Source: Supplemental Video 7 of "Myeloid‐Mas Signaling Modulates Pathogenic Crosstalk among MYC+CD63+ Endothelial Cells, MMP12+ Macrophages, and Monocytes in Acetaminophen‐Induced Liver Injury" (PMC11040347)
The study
The authors give fasted mice an overdose of acetaminophen (APAP, normally 300 mg/kg) and study endothelial cells, macrophages and monocytes in the injured liver, and the part played by the receptor Mas, using sequencing, tissue staining and imaging of live anaesthetised mice.

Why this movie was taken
It films the exposed liver of a living LysM-cre Rosa26-tdTomato mouse after APAP, by 3D light-field microscopy (DAOSLIMIT, 63x objective). Red is tdTomato, a genetic tracer of myeloid cells; blue is injected anti-CD31, marking endothelial cells; green is injected anti-CD63. The file opens with a title card and set-up drawing. In the later view, two boxes appear to show the same volume, one with dotted outlines around two cells, beside a plot of cell distance against time. The methods give 2 s exposures with 18 or 28 s intervals. The printed clock reads 25:09:40 at the end, probably counted from APAP injection. Scale bar 10 µm in that view; playback x157.6.

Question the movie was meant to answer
How do myeloid cells and CD63-positive endothelial cells move and lie relative to each other over time in the injured liver?

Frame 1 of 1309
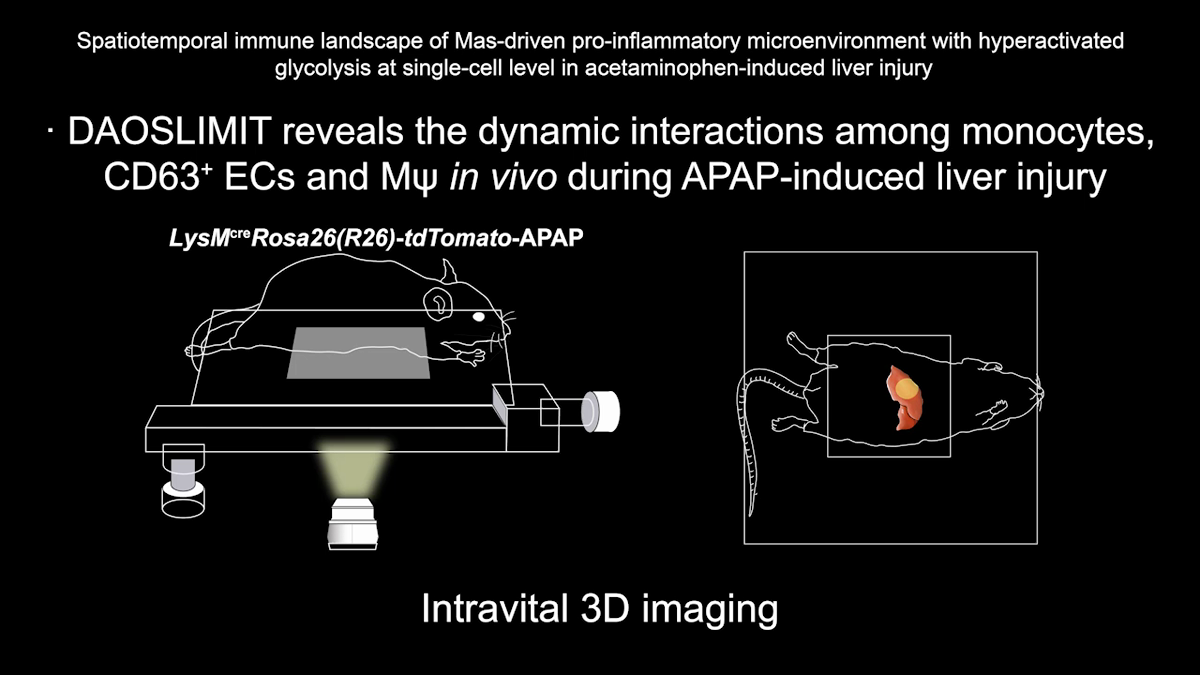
The system is the liver sinusoid of a living mouse poisoned with acetaminophen. Sinusoids are narrow blood channels lined by thin, fenestrated endothelial cells, with Kupffer cells, the resident macrophages, inside them and hepatocytes just beyond. From other work, hepatocytes around the central veins convert the drug to reactive NAPQI, which exhausts glutathione, damages mitochondria and kills the cells. Their debris and chemokines such as CCL2 draw in neutrophils, then monocytes that can mature into macrophages and help clear dead tissue.

LysM-cre switches on tdTomato permanently in myeloid cells, so it traces lineage and cannot by itself separate monocytes, macrophages and neutrophils. Injected anti-CD31 marks endothelium. Anti-CD63 reports a tetraspanin of late endosomes and Weibel-Palade bodies that reaches the surface when these fuse with the plasma membrane; in endothelium it helps P-selectin hold leukocytes. Because macrophages and platelets can also carry CD63, endothelial identity needs CD31 overlap.

The experiment asks whether myeloid cells pass, pause beside or stay with CD63-positive endothelium. No cell is visible yet: this card only shows an anaesthetised mouse's liver imaged from below, so the state of the injury and any contacts remain to be seen.

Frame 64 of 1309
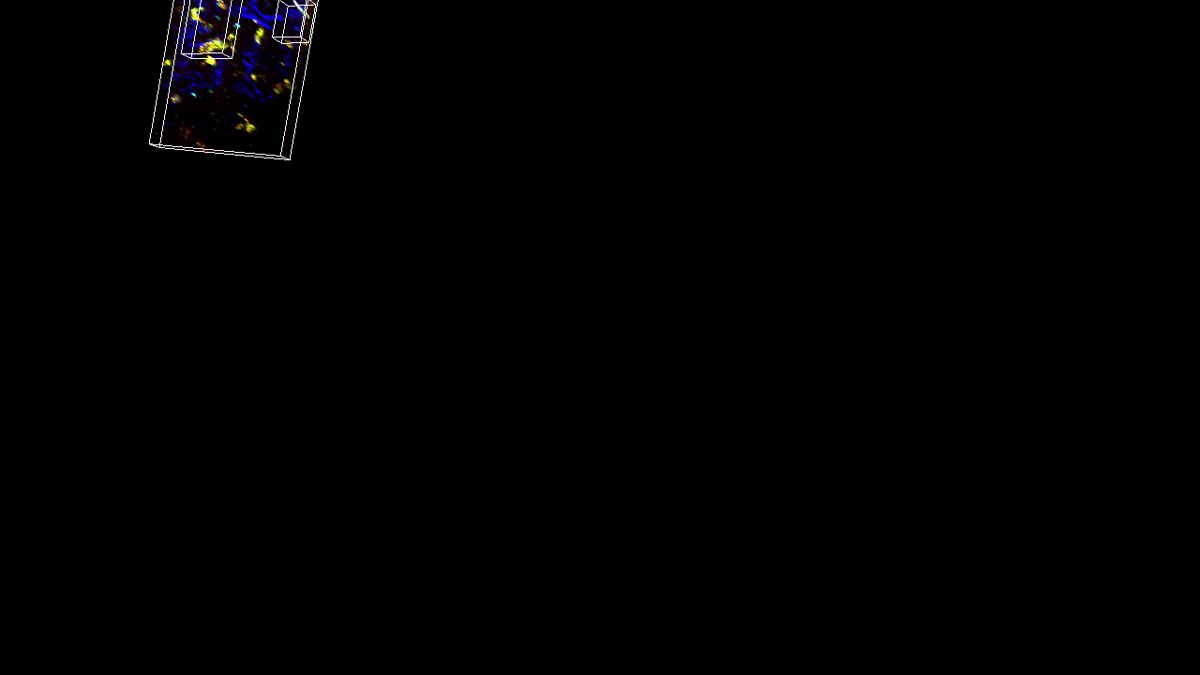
The injured liver's sinusoid network comes into view, with myeloid cells scattered along and between its vessels. CD31 outlines the endothelium as short, broken strands, and tdTomato-positive cells sit singly or in small clumps among them. That fits cells lodged in or beside sinusoids, though one still view cannot separate settled Kupffer cells from recruited monocytes or neutrophils.

Most of the bright myeloid bodies also carry CD63 signal, while only a few small spots combine CD63 with CD31, as a CD63-positive endothelial cell should. The macrophages may therefore hold much of the CD63 themselves, in lysosomes or through Fc-receptor capture of the injected antibody; alternatively, they lie against CD63-positive endothelium and overlap it in this tilted projection.

CD31 thins toward one end of the volume. In other work APAP damages sinusoidal endothelium, but uneven antibody delivery or depth could explain this too. No movement can be judged yet.

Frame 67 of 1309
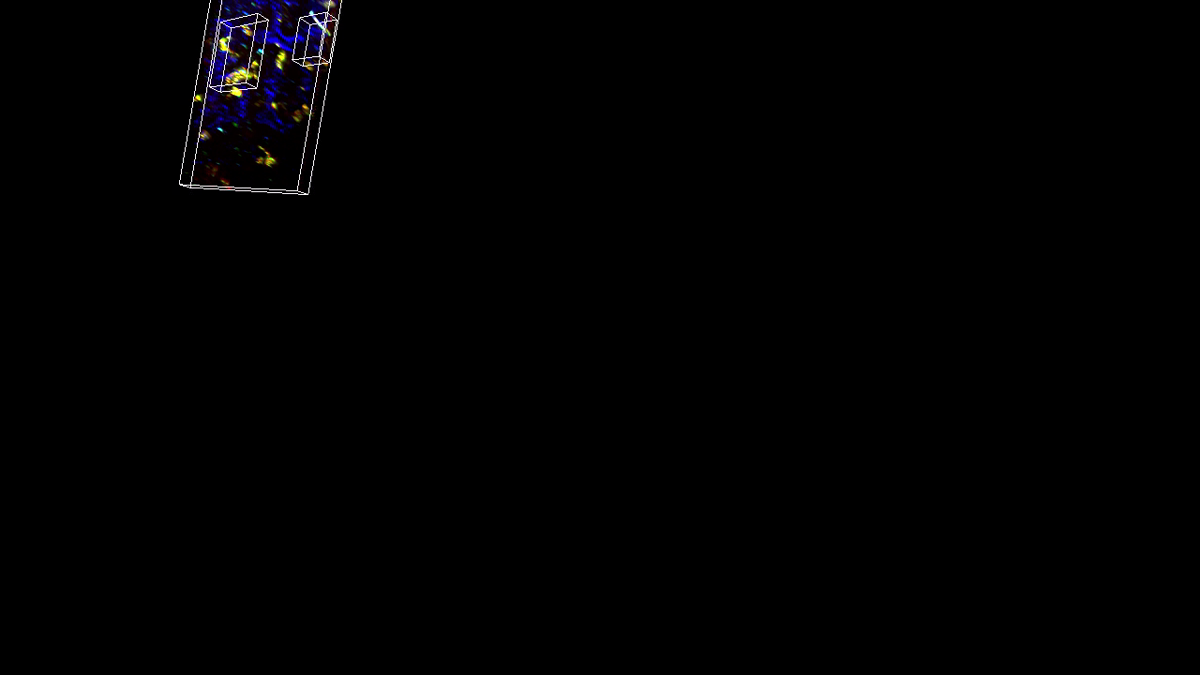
The tissue did not visibly change. The myeloid cells and CD31-lined sinusoids keep the same arrangement while the whole rendered volume slides into view, so this shift is not cell migration.

The fuller view does show more of how the cells sit. A large clump of tdTomato- and CD63-positive cells lies among dense CD31 strands, as expected of macrophages or recruited leukocytes lodged in sinusoids. At the CD31-poor end, one double-positive cell or small cluster extends a thin arm. That shape would suit a spread macrophage better than a round circulating cell, but two touching cells could look the same.

Small CD63 spots without tdTomato are also scattered there, a few overlapping CD31. These could be patches of CD63-positive endothelium, platelets or shed vesicles. They show that not all the CD63 signal belongs to myeloid cells, so the marker has at least two sources here.

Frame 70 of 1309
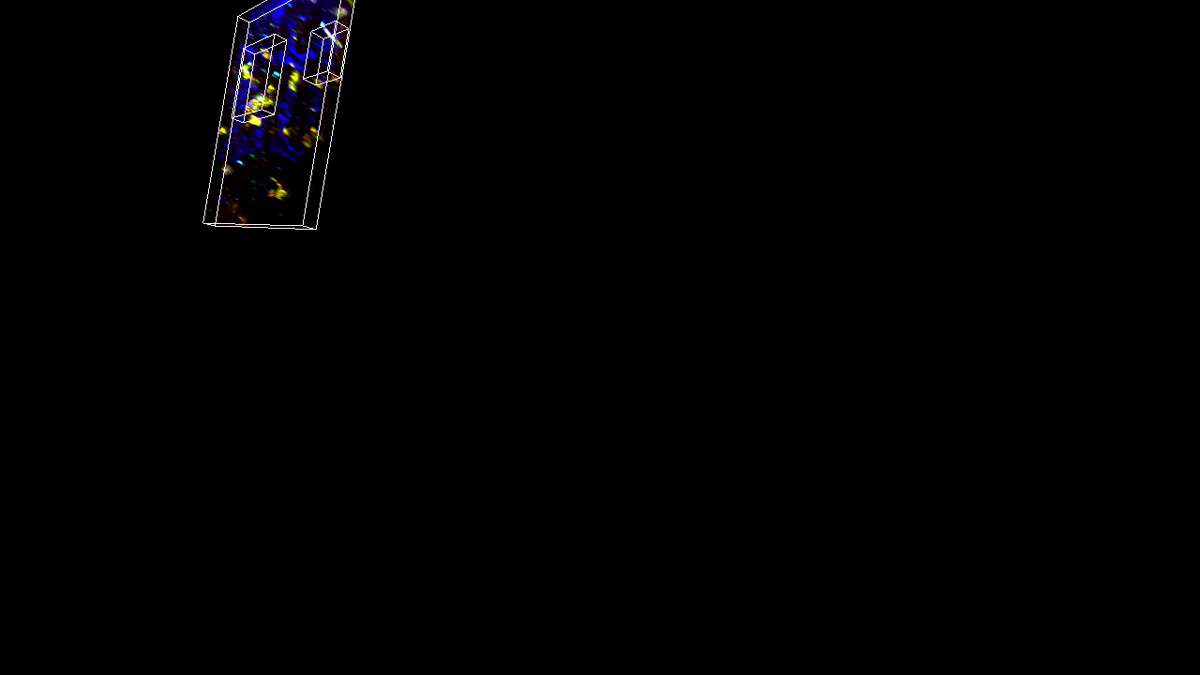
The liver tissue did not visibly change: the myeloid cells, CD63 spots and CD31-lined sinusoids keep their relative positions while the whole rendered volume slides and turns. The arm on the double-positive cell or cluster at the CD31-poor end also keeps its form. No clock is shown, so this stillness cannot tell us whether the cells are firmly adherent.

The myeloid population is not uniform in its CD63 signal. Near that same end, a few dim cells show tdTomato with little CD63, unlike the double-positive clump among the denser sinusoids. They may be a different myeloid type or state, or may simply have received less antibody.

A small spot positive for both CD63 and CD31 lies near the clump, inside one of the outlined subvolumes. It is a candidate CD63-positive endothelial site close to myeloid cells, but this projection cannot show whether they touch.

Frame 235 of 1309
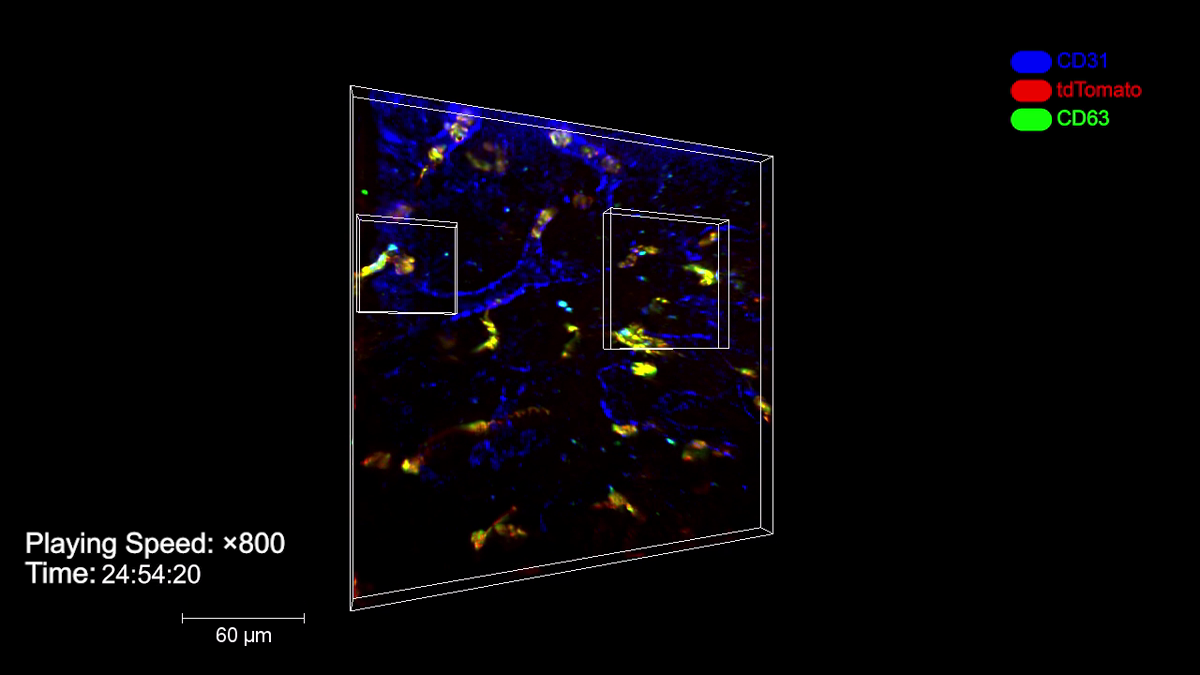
The liver now shows two myeloid behaviours at about 24 h, probably since the overdose: some cells stay put while others move through the vessels. Elongated, CD63-bright cells hold their places among the sinusoids from 24:11 to 24:54, as Kupffer cells or firmly adherent macrophages would. Rounder, mottled tdTomato cells with weaker CD63 gather in the CD31-lined vessels along one edge.

One myeloid cell reaches the vessel fork by 24:40 and lies stretched within the upper branch from 24:41. Through 24:54 a cell then shifts up and down that branch without flowing out. This looks like crawling inside the vessel, as patrolling monocytes do in other tissues, though neutrophils also crawl and successive cells could take turns there.

In the smaller outlined subvolume, a tdTomato cell appears faintly by 24:40 and by 24:54 lies against a stationary structure whose tip carries CD63 and CD31. This could be recruitment to CD63-positive endothelium, but the structure also carries tdTomato, so the partner may be another myeloid cell.

Seen face-on, CD31 traces paired, branching vessel walls, so the earlier broken strands partly reflected the tilted view.

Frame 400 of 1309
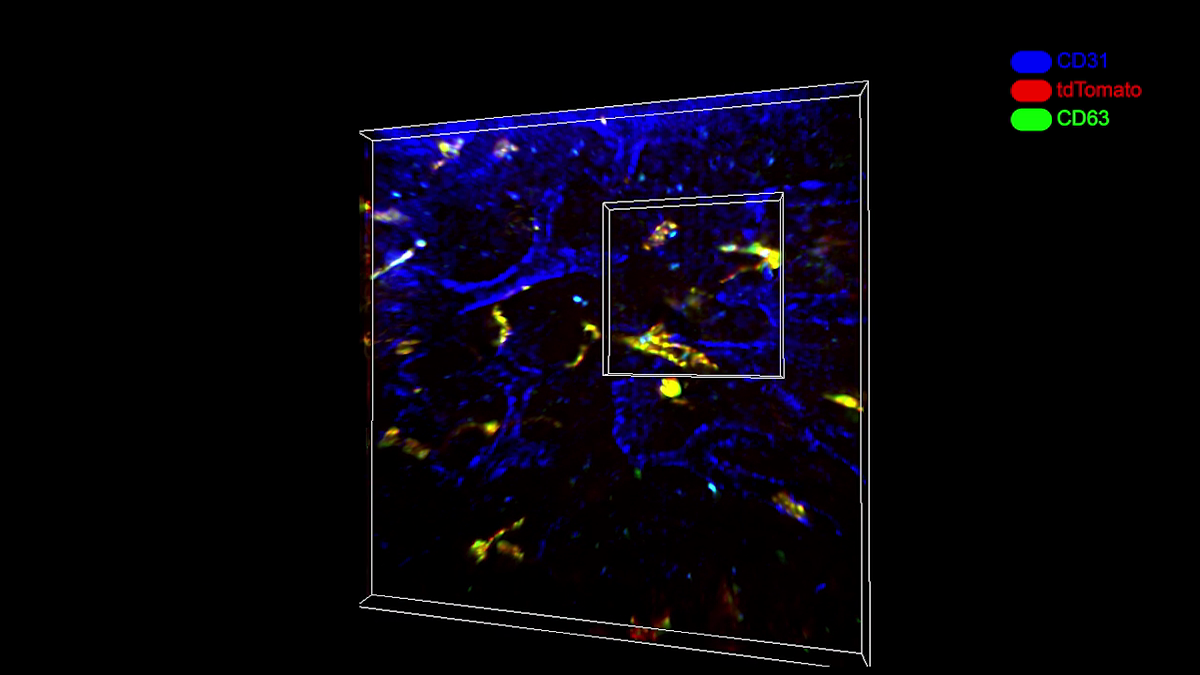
The injured liver gathers more tdTomato-positive myeloid cells between 24:54 and 26:13, most strikingly at its CD31-poor end. There a scatter of cells grows into a dense, dim band, and bright tdTomato in that third covers more than three times the area it did at 24:00. In other work, monocytes and neutrophils gather in centrilobular necrotic areas at this stage [PMC5451509], where vessels are also disrupted [PMC9368782]. This end may be such a zone, but neither cell death nor zonation is labelled, and tissue drifting into view could add to the band.

In the larger subvolume, an elongated cell is present near the middle by 25:23, and a bright, irregular body remains there at 26:08, suggesting recruitment and retention.

Elongated cells below the vessel fork hold position, as Kupffer cells would. In the branch above it, stretched myeloid cells keep shifting up and down over about 20 µm, and by 25:30 that branch is briefly empty while a cell lies in the lower limb. They probably crawl along the vessel. In the smaller subvolume, the rounded neighbour is no longer distinct at 25:08, but myeloid signal surrounds the CD63/CD31-bearing tip again by 25:23, suggesting a changing contact.

The final, clockless view repeats the 24:00 arrangement. Its CD31 looks stronger even than in the clocked 24:00 view, so this is a brighter rendering and not vessel recovery.

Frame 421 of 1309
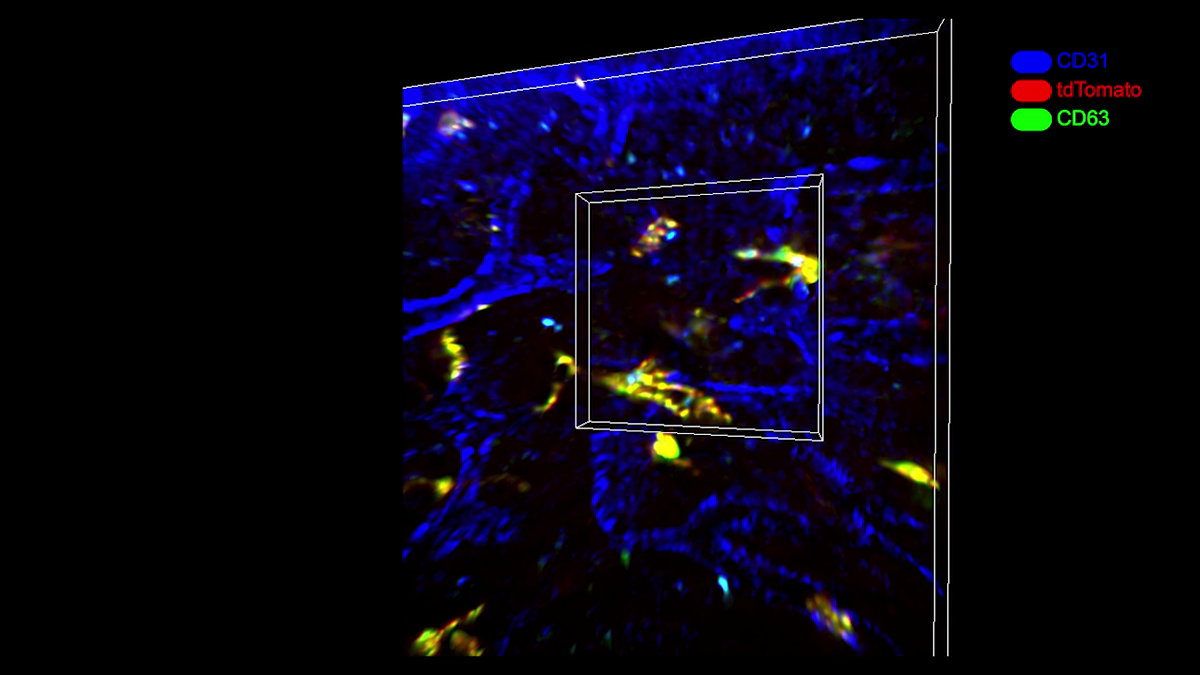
The injured liver did not visibly change: the myeloid cells, CD63 spots and CD31-lined vessels keep their relative positions and shapes while the view closes in on the larger subvolume. With no running clock, this stillness says nothing about adhesion.

The closer view shows several kinds of neighbour in that subvolume. A branched tdTomato/CD63-positive cell extends arms, one with a tip that carries CD63 and CD31. A compact, mottled myeloid cell has a CD63/CD31 spot at its side, and a long myeloid cell or cluster beside a CD31-lined vessel has a similar patch within its outline. Another such spot stands apart from bright tdTomato. Myeloid cells may therefore lie against, or partly over, small pieces of CD63-positive endothelium.

My earlier use of CD31 overlap to identify endothelium needs a caution: activated platelets can carry both markers, and macrophages could have engulfed labelled endothelial fragments.

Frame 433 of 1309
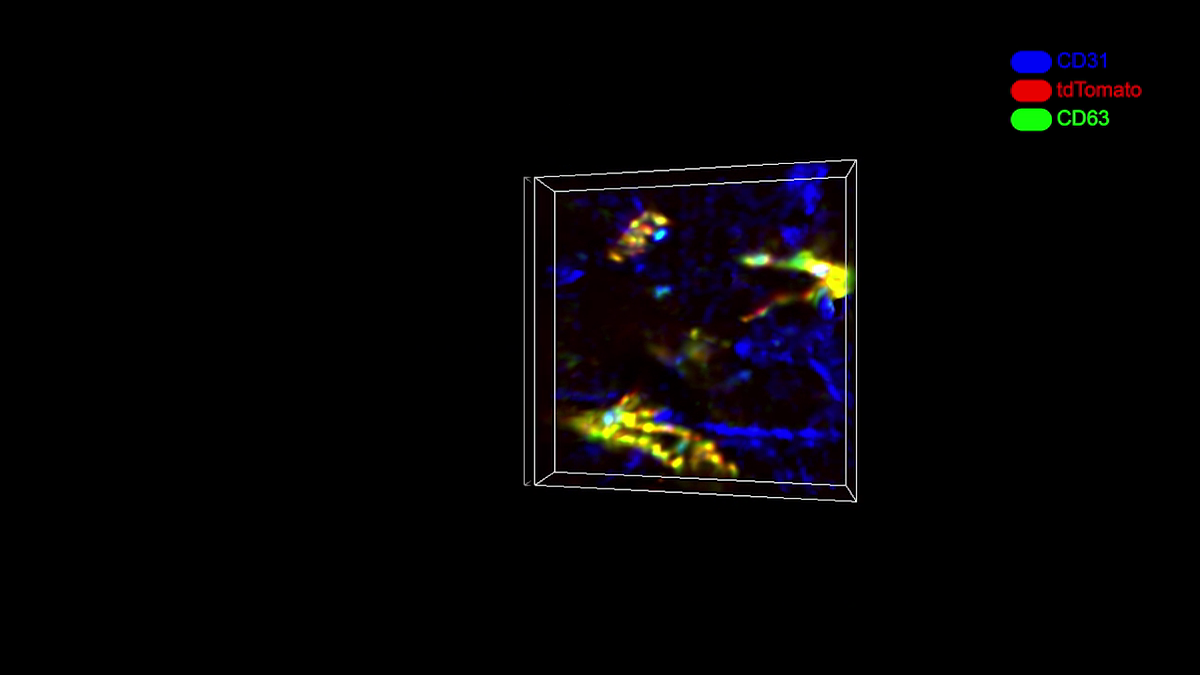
The injured liver did not visibly change: the myeloid cells and CD31-lined vessel in the larger subvolume keep their shapes and spacing while the surrounding tissue is cut away. With no running clock, this isn't a loss of cells or vessels.

The CD63/CD31 spots stay beside or within the compact, branched and long myeloid cells after the cut, so they belong to this piece of tissue and are not overlap from outside it. Overlap in depth within the piece remains possible. CD63 is beaded along the long and compact cells, which would suit lysosomes or internalised antibody in macrophages better than an even surface coat, though reconstruction could add to the graininess. Between them lies a faint, diffuse tdTomato/CD63 structure with a little CD31 beside it, perhaps a deeper or weakly labelled myeloid cell.

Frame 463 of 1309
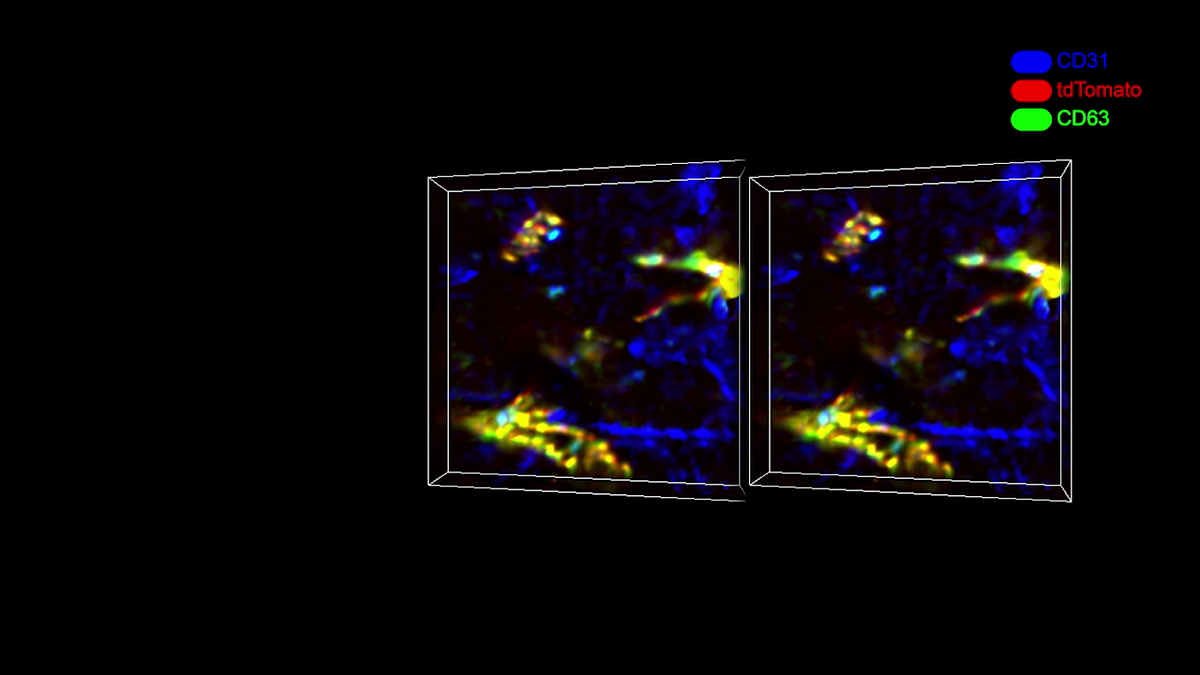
The injured liver did not visibly change. The same piece of tissue is now shown twice, with every myeloid cell, CD63/CD31 spot and vessel segment matching between the copies, so no cells have divided or arrived. With no running clock, the match says nothing about how long contacts last.

The branched myeloid cell is not uniform. Its upper arm is rich in CD63 and ends in the CD63/CD31 tip, while its lower arm is mostly tdTomato with less CD63. CD63-bearing lysosomes or captured antibody may be concentrated on one side of the cell. Alternatively, the upper arm may be partly a strip of CD63-positive endothelium with the myeloid cell lying along it, or the arms may belong to two cells. Seeing whether the tip and the cell body move together or separately once time runs would help tell these apart.

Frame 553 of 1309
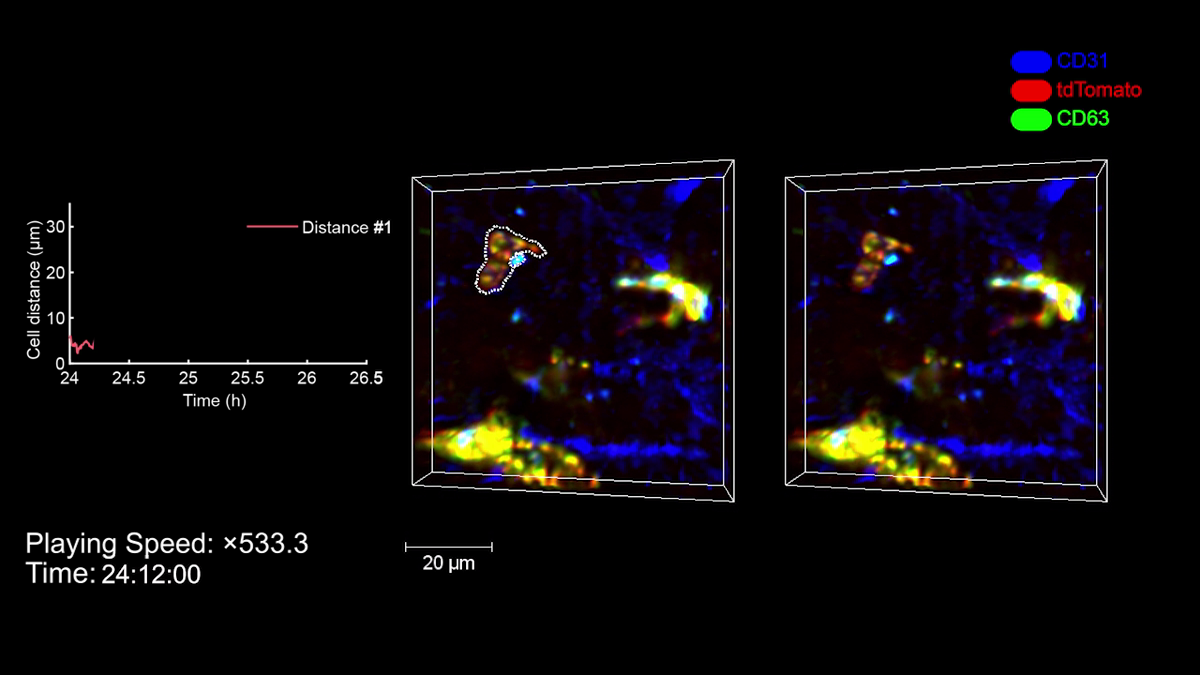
The compact myeloid cell stays with its CD63/CD31-positive partner for the first 12 minutes of this run, while actively changing shape around it. The plotted distance for pair #1 wavers between about 2 and 6 µm. It is probably measured between centres, because the edges lie side by side throughout. The cell bends from an oblique oval into a notched form, with a thin arm above the spot and a lobe extending away below it. This suggests actin-driven probing while anchored, perhaps through P-selectin or integrins. Touch is likely but not proven, and the small partner could still be an endothelial patch, a platelet or a labelled fragment.

Nearby spots and the vessel shift together, so much of the pair's displacement is tissue drift.

The branched cell's tip and body also stay together, but shared drift prevents this from settling whether they are one cell. Its lower arm fades, through retraction or a change in depth. One end of the long myeloid cell or cluster becomes rounder and denser, probably by contraction or cells overlapping.

